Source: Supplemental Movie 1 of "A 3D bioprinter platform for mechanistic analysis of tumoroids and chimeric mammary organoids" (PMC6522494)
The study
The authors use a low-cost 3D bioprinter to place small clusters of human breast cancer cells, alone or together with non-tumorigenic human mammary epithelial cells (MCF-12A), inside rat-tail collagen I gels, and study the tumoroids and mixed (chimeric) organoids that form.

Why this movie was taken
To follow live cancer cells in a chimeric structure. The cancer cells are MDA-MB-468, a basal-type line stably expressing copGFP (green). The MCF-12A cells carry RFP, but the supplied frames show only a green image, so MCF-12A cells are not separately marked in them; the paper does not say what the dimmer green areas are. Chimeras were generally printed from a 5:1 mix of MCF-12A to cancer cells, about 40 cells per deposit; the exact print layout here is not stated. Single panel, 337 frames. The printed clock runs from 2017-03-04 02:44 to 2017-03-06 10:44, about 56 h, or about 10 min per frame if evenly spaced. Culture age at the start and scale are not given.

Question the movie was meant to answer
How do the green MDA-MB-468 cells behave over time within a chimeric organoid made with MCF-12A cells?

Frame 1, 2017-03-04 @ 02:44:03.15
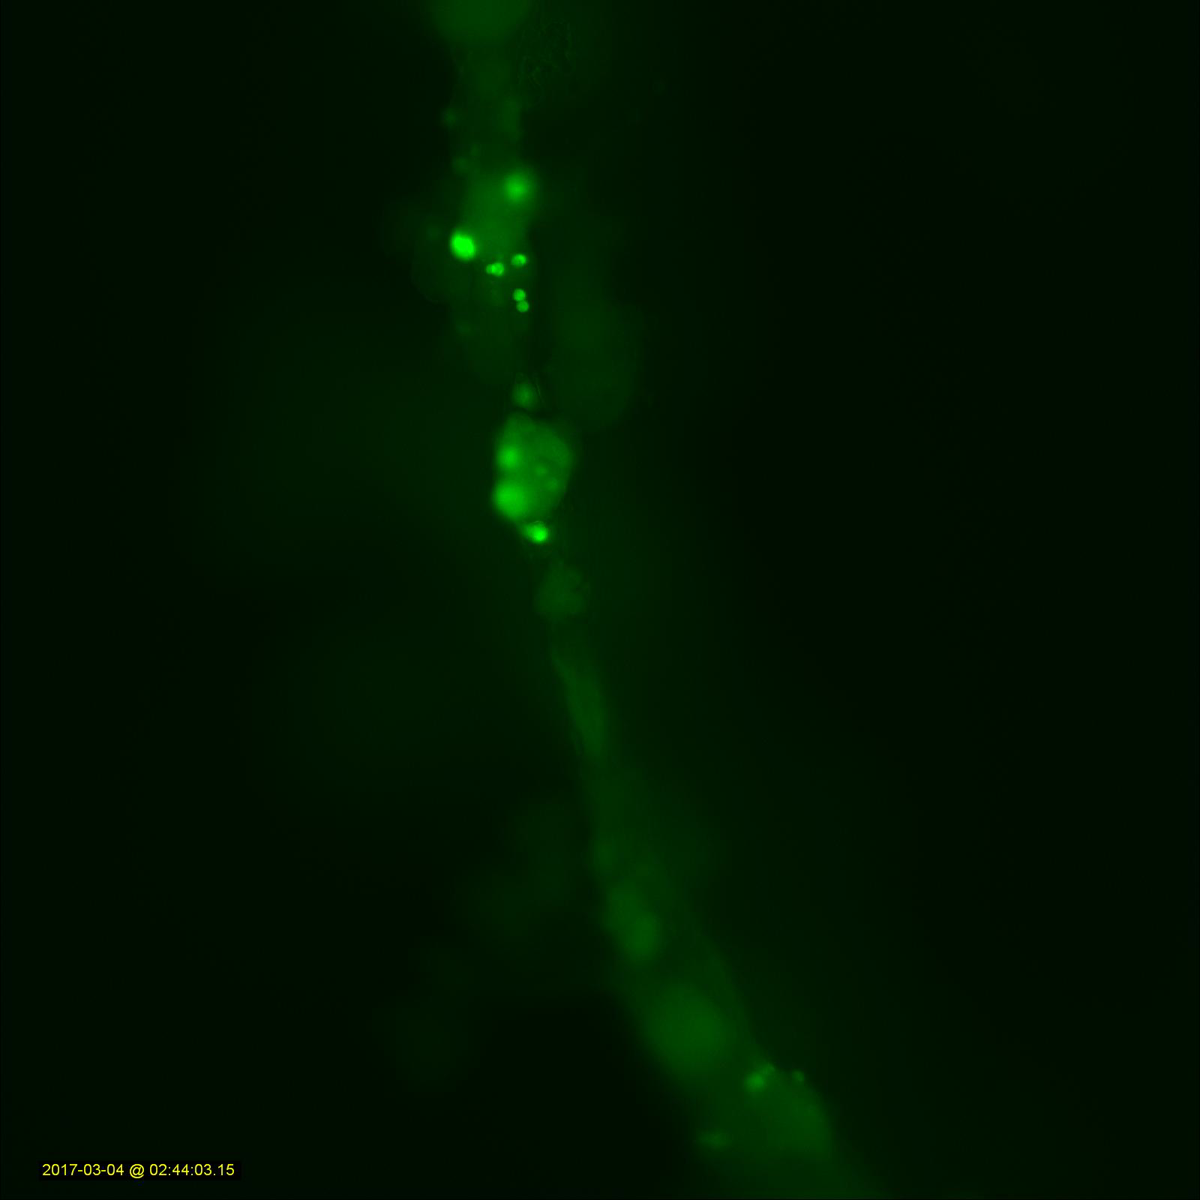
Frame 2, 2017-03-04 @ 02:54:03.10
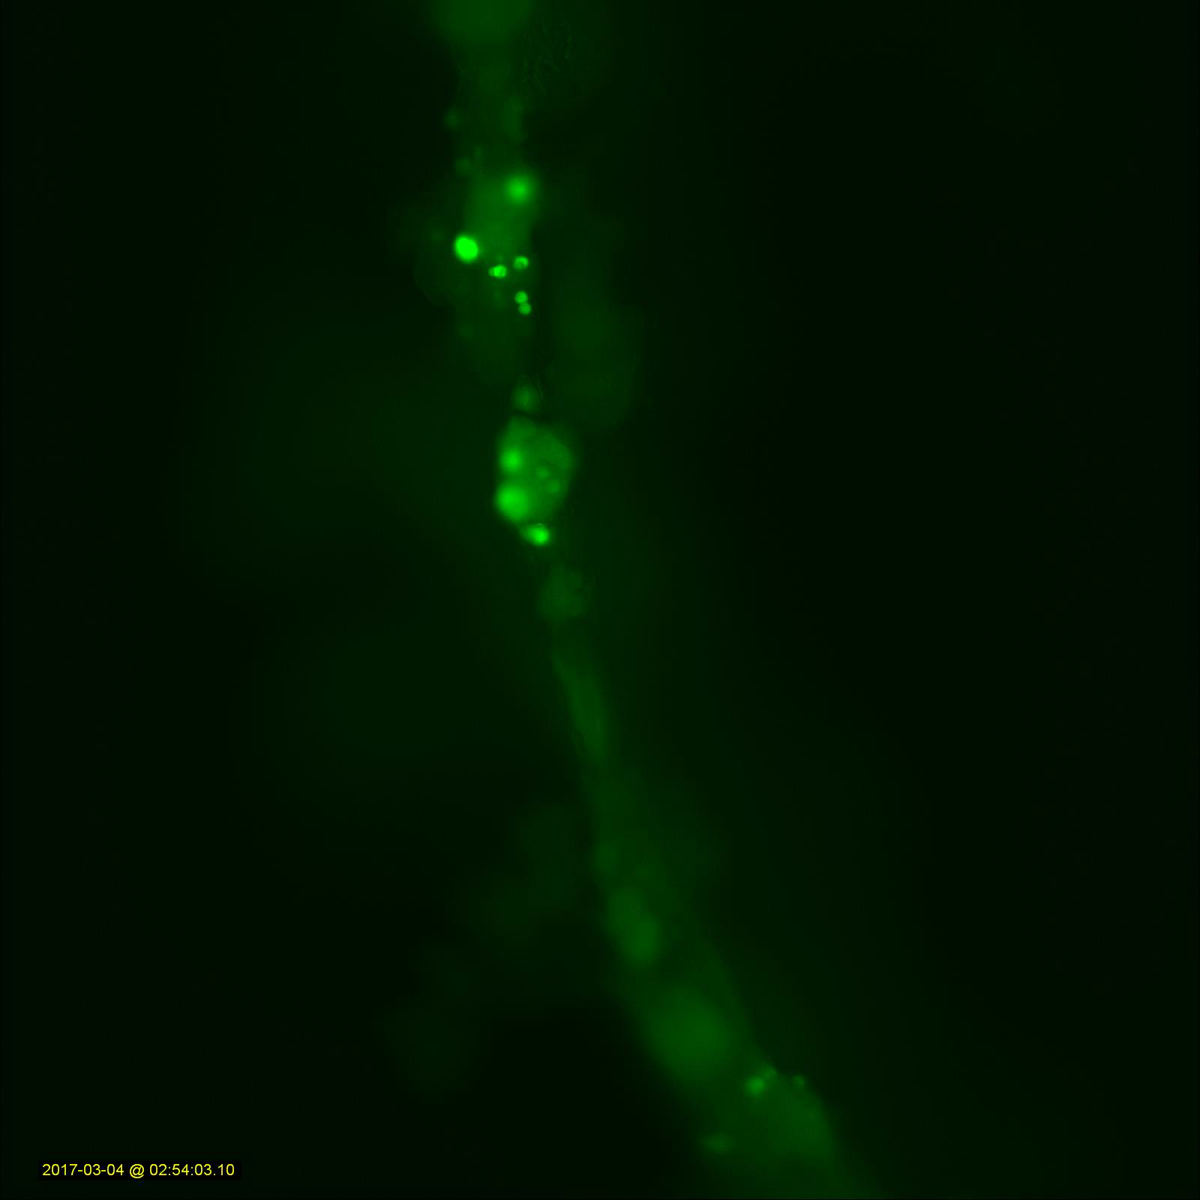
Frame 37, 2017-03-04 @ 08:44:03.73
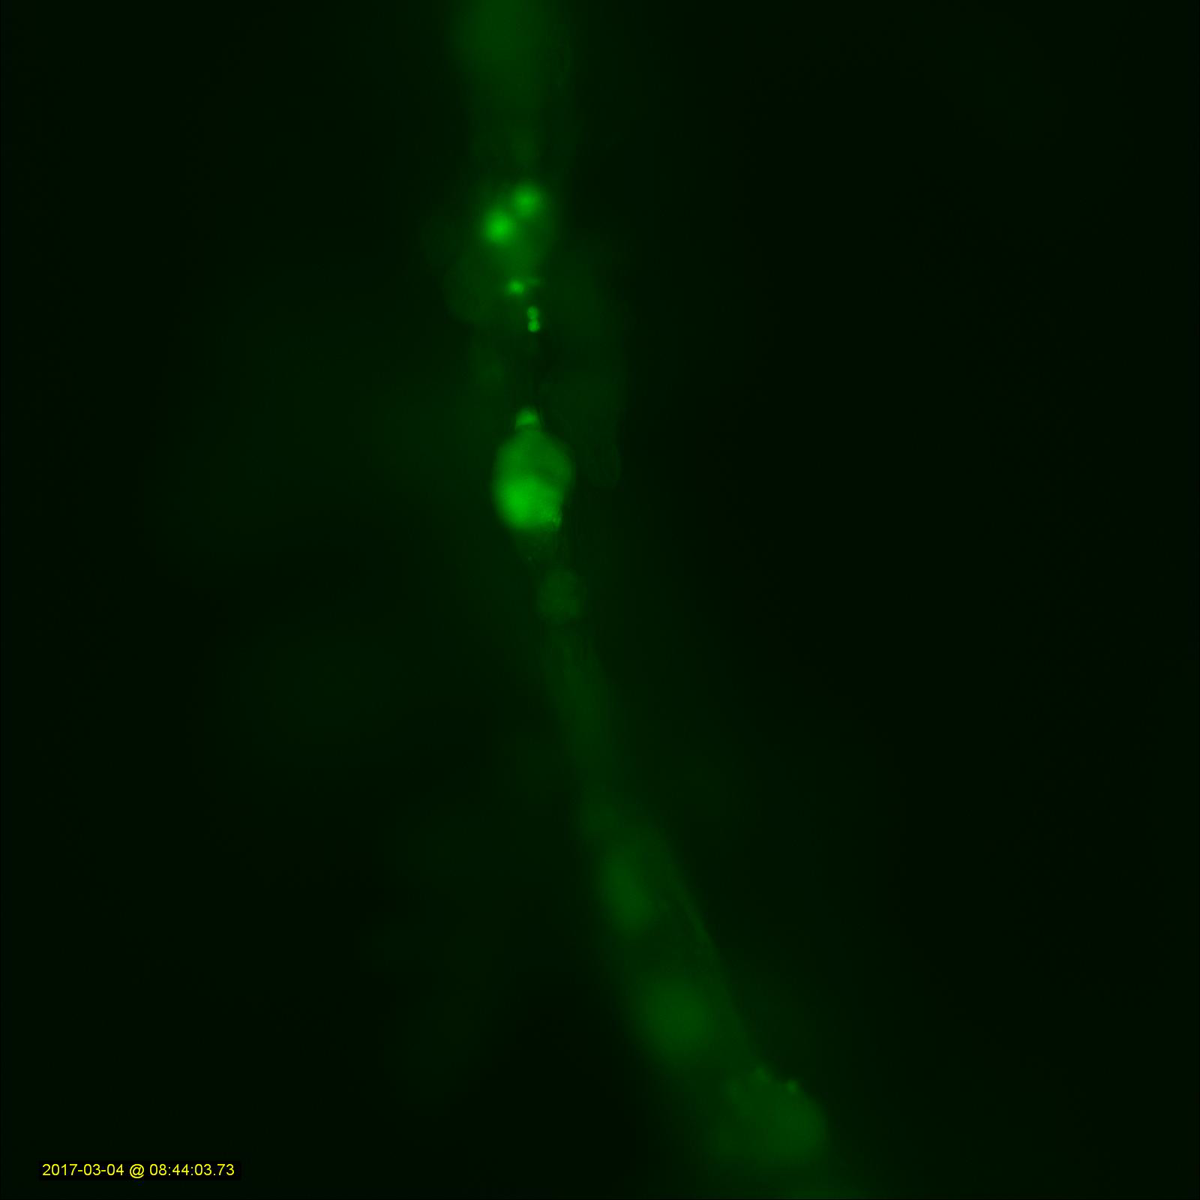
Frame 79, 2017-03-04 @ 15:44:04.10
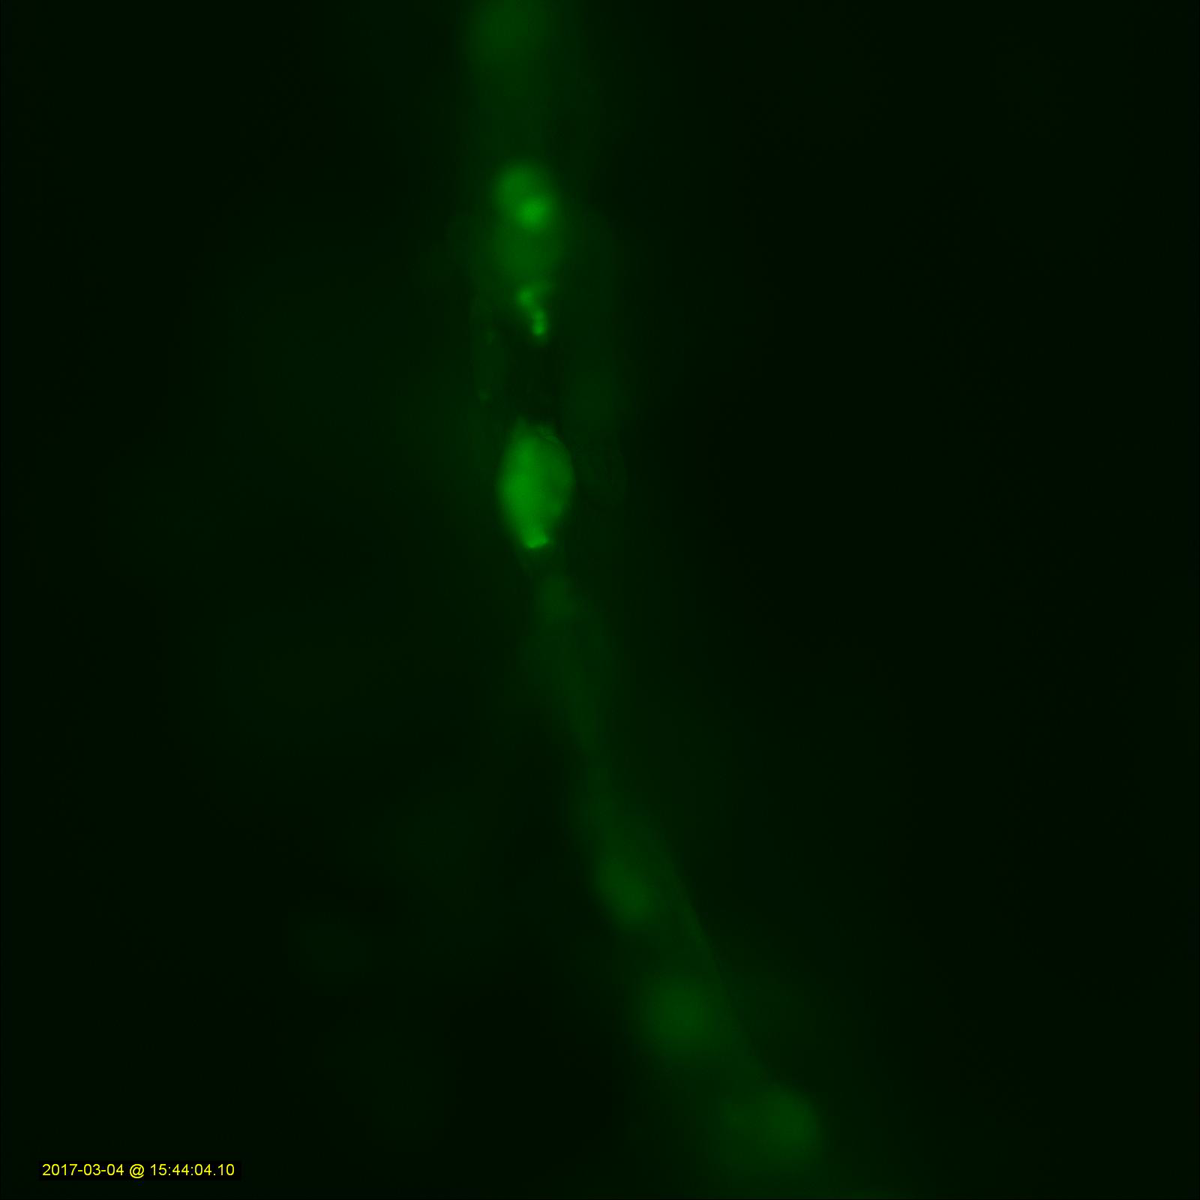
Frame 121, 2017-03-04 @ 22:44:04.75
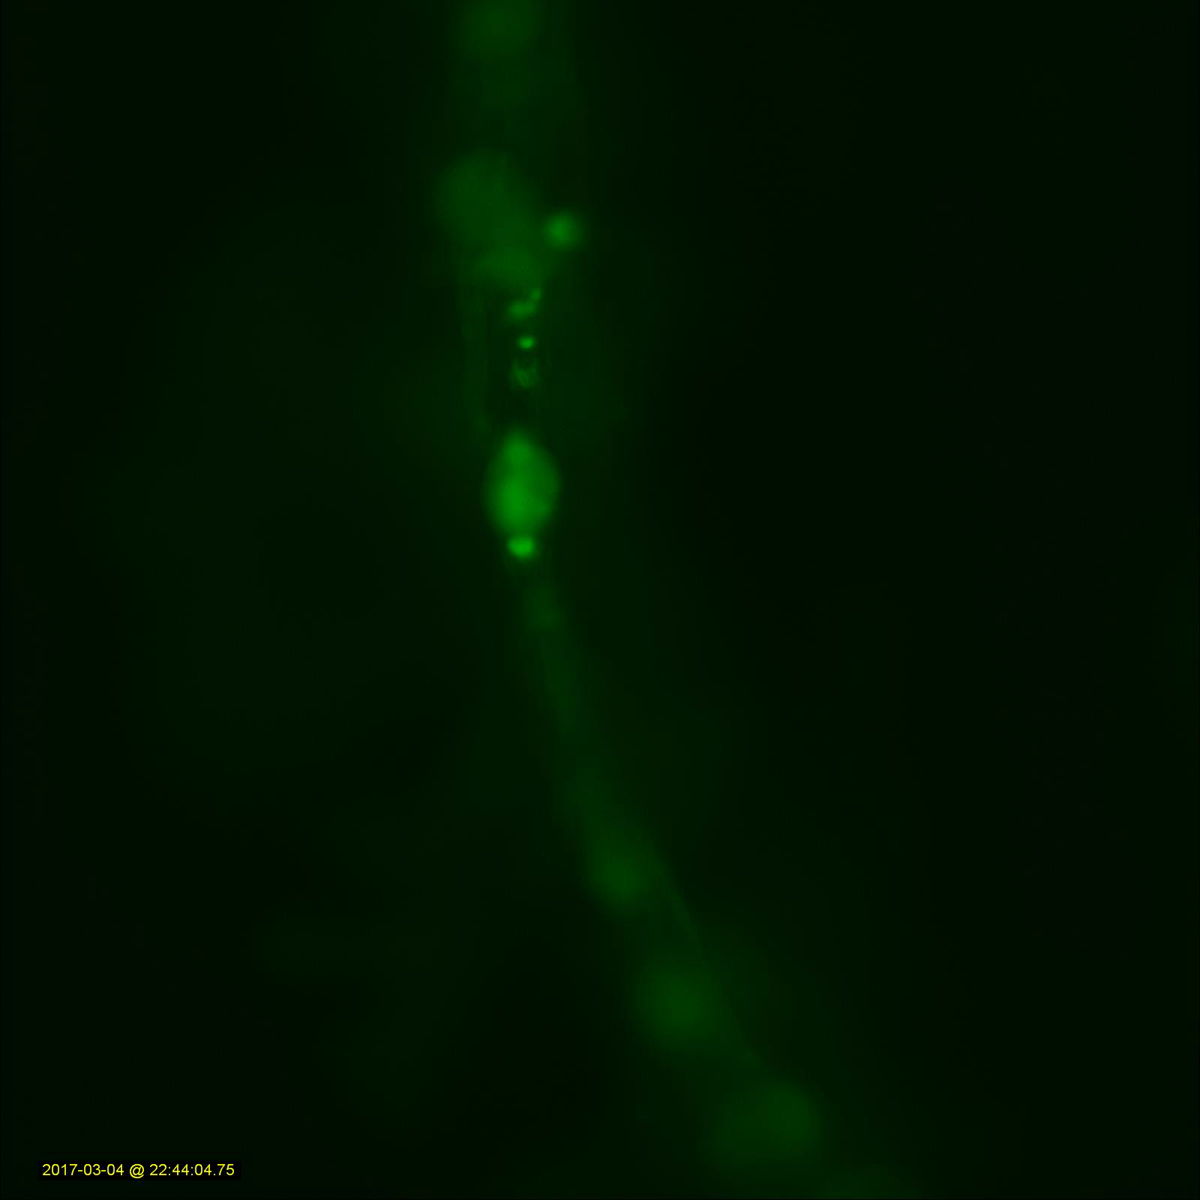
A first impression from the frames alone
Repeated out-and-back excursions from one pole, with a reach that seems to shrink. Frames: a small body just beyond this tip comes into contact by about frame 37, moves onto the shoulder, leaves after about frame 82, crosses much of the gap and is back by about frame 158. A body extends again on a thin neck around frames 186-202 and is flattened on the tip by frame 230. A third projection extends, pinches off by about frame 284, then stays close and partly closes its gap. The second and third trips do not seem to reach as far as the first. Inference: a tether, a confined track or a cell attracted back to its cluster could make the trips reversible. The shrinking reach could reflect the closing gap as the cord shortens, or declining motility. It is not known whether one cell makes all the trips.

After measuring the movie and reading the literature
Green bodies leave and rejoin a cancer-cell cluster
In one 56-hour movie, green bodies moved out from one end of one cancer-cell cluster three times; two came back fully and one only partly, the trips do not get steadily shorter, and why they turn back was not tested.

Three limits come first. The trips do not shorten progressively, one cell is not shown to make them all, and the cause of turning back cannot be tested here.

A green MDA-MB-468 cluster sits in a cord made with MCF-12A cells. One end faces a dark gap and a row of tiny bright bodies. From this end bodies moved out three times. The first left the right shoulder near frame 85, was 124 px from the cluster centre at frame 131 and was back by about frame 155. The second, on a stalk, peaked at 87 px at frame 198 and lay flat on the tip by frame 230. The third peaked at 86 px at frame 310 and had come back only to 68 px at the end. So two of three returned fully.

This is not drift: the row and the opposite cap each held within SD 3.2 px. It is also one-sided in this cluster. Detached bodies were found at this pole in 204 of 337 frames, and at the other pole and both sides in none.

The reach from the cluster edge was 70, 42 and 55 px, so only the first trip stands out, and the third body moved out of focus. The gap was about 89 px at the first peak and 91 px before the second trip, so closure is not the reason.

Two bodies share the tip from frame 45, and a faint second body overlaps the first traveller where it turns. Brightness rises by about half between its outward and return legs, although defocus can cause similar changes.

A tether fits the second trip, which has a stalk. The first has none visible, and leaves on one side and returns on the other. Return was faster than departure in trip 1 but equal in trip 2, so attraction is not shown. A channel is plausible but only half supported: a dim strip is clear on the left in 13 of 13 samples of the first two trips, weak on the right, and missing in the third.

The paper says only that cancer cells migrate actively inside the organoids. Its cancer-only tumoroids spread in all directions, but as still images. The nearest opened work shows single cells reversing in collagen channels. What is left as new is departure from and return to the same cluster. Movie 2, another line and about one trip long, shows none.

Ordinary motility with reversal is the simplest reading. Nuclear labels, z-stacks and replicate clusters are needed for more.

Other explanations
1. Different bodies make the trips. About 0.5 for at least one trip; compatible with the best explanation. For: two bodies at the tip from F45; a faint second body overlaps the trip 1 traveller at F102-140 and parts from it at F136-146; brightness rises about half between legs. Against: continuous track at the turn; blur alone cut the trip 3 body from 39k to 26k.

2. Protrusion or tether that retracts. About 0.2; plausible for 1 of 3 trips. For: trip 2 stalk 58-65 against background 20-21. Against in trip 1: gap only 30-33, and the body leaves at dx +26 and returns at dx -18. A dim tether is not excluded.

3. Attraction back to the cluster. About 0.1. For: trip 1 returns faster than it leaves. Against: trip 2 is symmetric (9.0, 9.5 px/h); trip 3 had not returned after about 4 h.

4. Passive debris or fluid movement. About 0.1. For: mottled texture F97-130. Against: active shapes, steady neighbouring row.

5. Drift or focus artefact. About 0.03 for in-plane motion; depth change is real and unmeasured.

6. Reach limited by a closing gap: contradicted between trips 1 and 2. Declining motility: trip 2 out (9.0 px/h) is no slower than trip 1 averaged over both legs (10.8 then 4.0), so not supported, n too small.

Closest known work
Nearest opened: PMC9110550 (passages). HT1080 cells in collagen channels change direction; single cells move backward more often than grouped ones. Same: reversal along a track. Left as new: departure from and return to the same cluster, at one pole, in a cancer/normal cord, seen in 2 full trips.
- PMC6522494 (source, opened): same movie; migration inside organoids, no reversals described.
- PMC6180647 (passages): same group; MCF-12A cells move towards neighbouring organoids; normal cells only, no leave-and-rejoin trips in passages read.
- PMC9084912 (passages): triple-negative HCC38 cells cluster on 2D, modelled by pseudopod pulling; a possible mechanism, no trips in passages read.
- PMC9424244 (abstract opening only): glioblastoma cells pushed persistently away from a spheroid, the opposite.
- PMC6707221 (abstract opening only): extrusion of E-cadherin-deficient mammary cells, not cycling.

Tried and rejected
- Progressive shrinking of reach: rejected, 70, 42, 55 px.
- Gap closure as cause: rejected for trips 1-2, about 89 and 91 px.
- Drift: rejected, landmarks SD 3.2 px.
- Two-sided sleeve: only the left strip is clear; right weak; neither in trip 3.
- Brightness as proof of cell identity: inconclusive.
- Tether in trip 1: none above haze.
- Automatic edge mask after F280: discarded, it swallowed the body.
- Ten literature searches, titles and abstracts, found no repeated leave-and-rejoin trips in a chimeric organoid; not proof of absence.

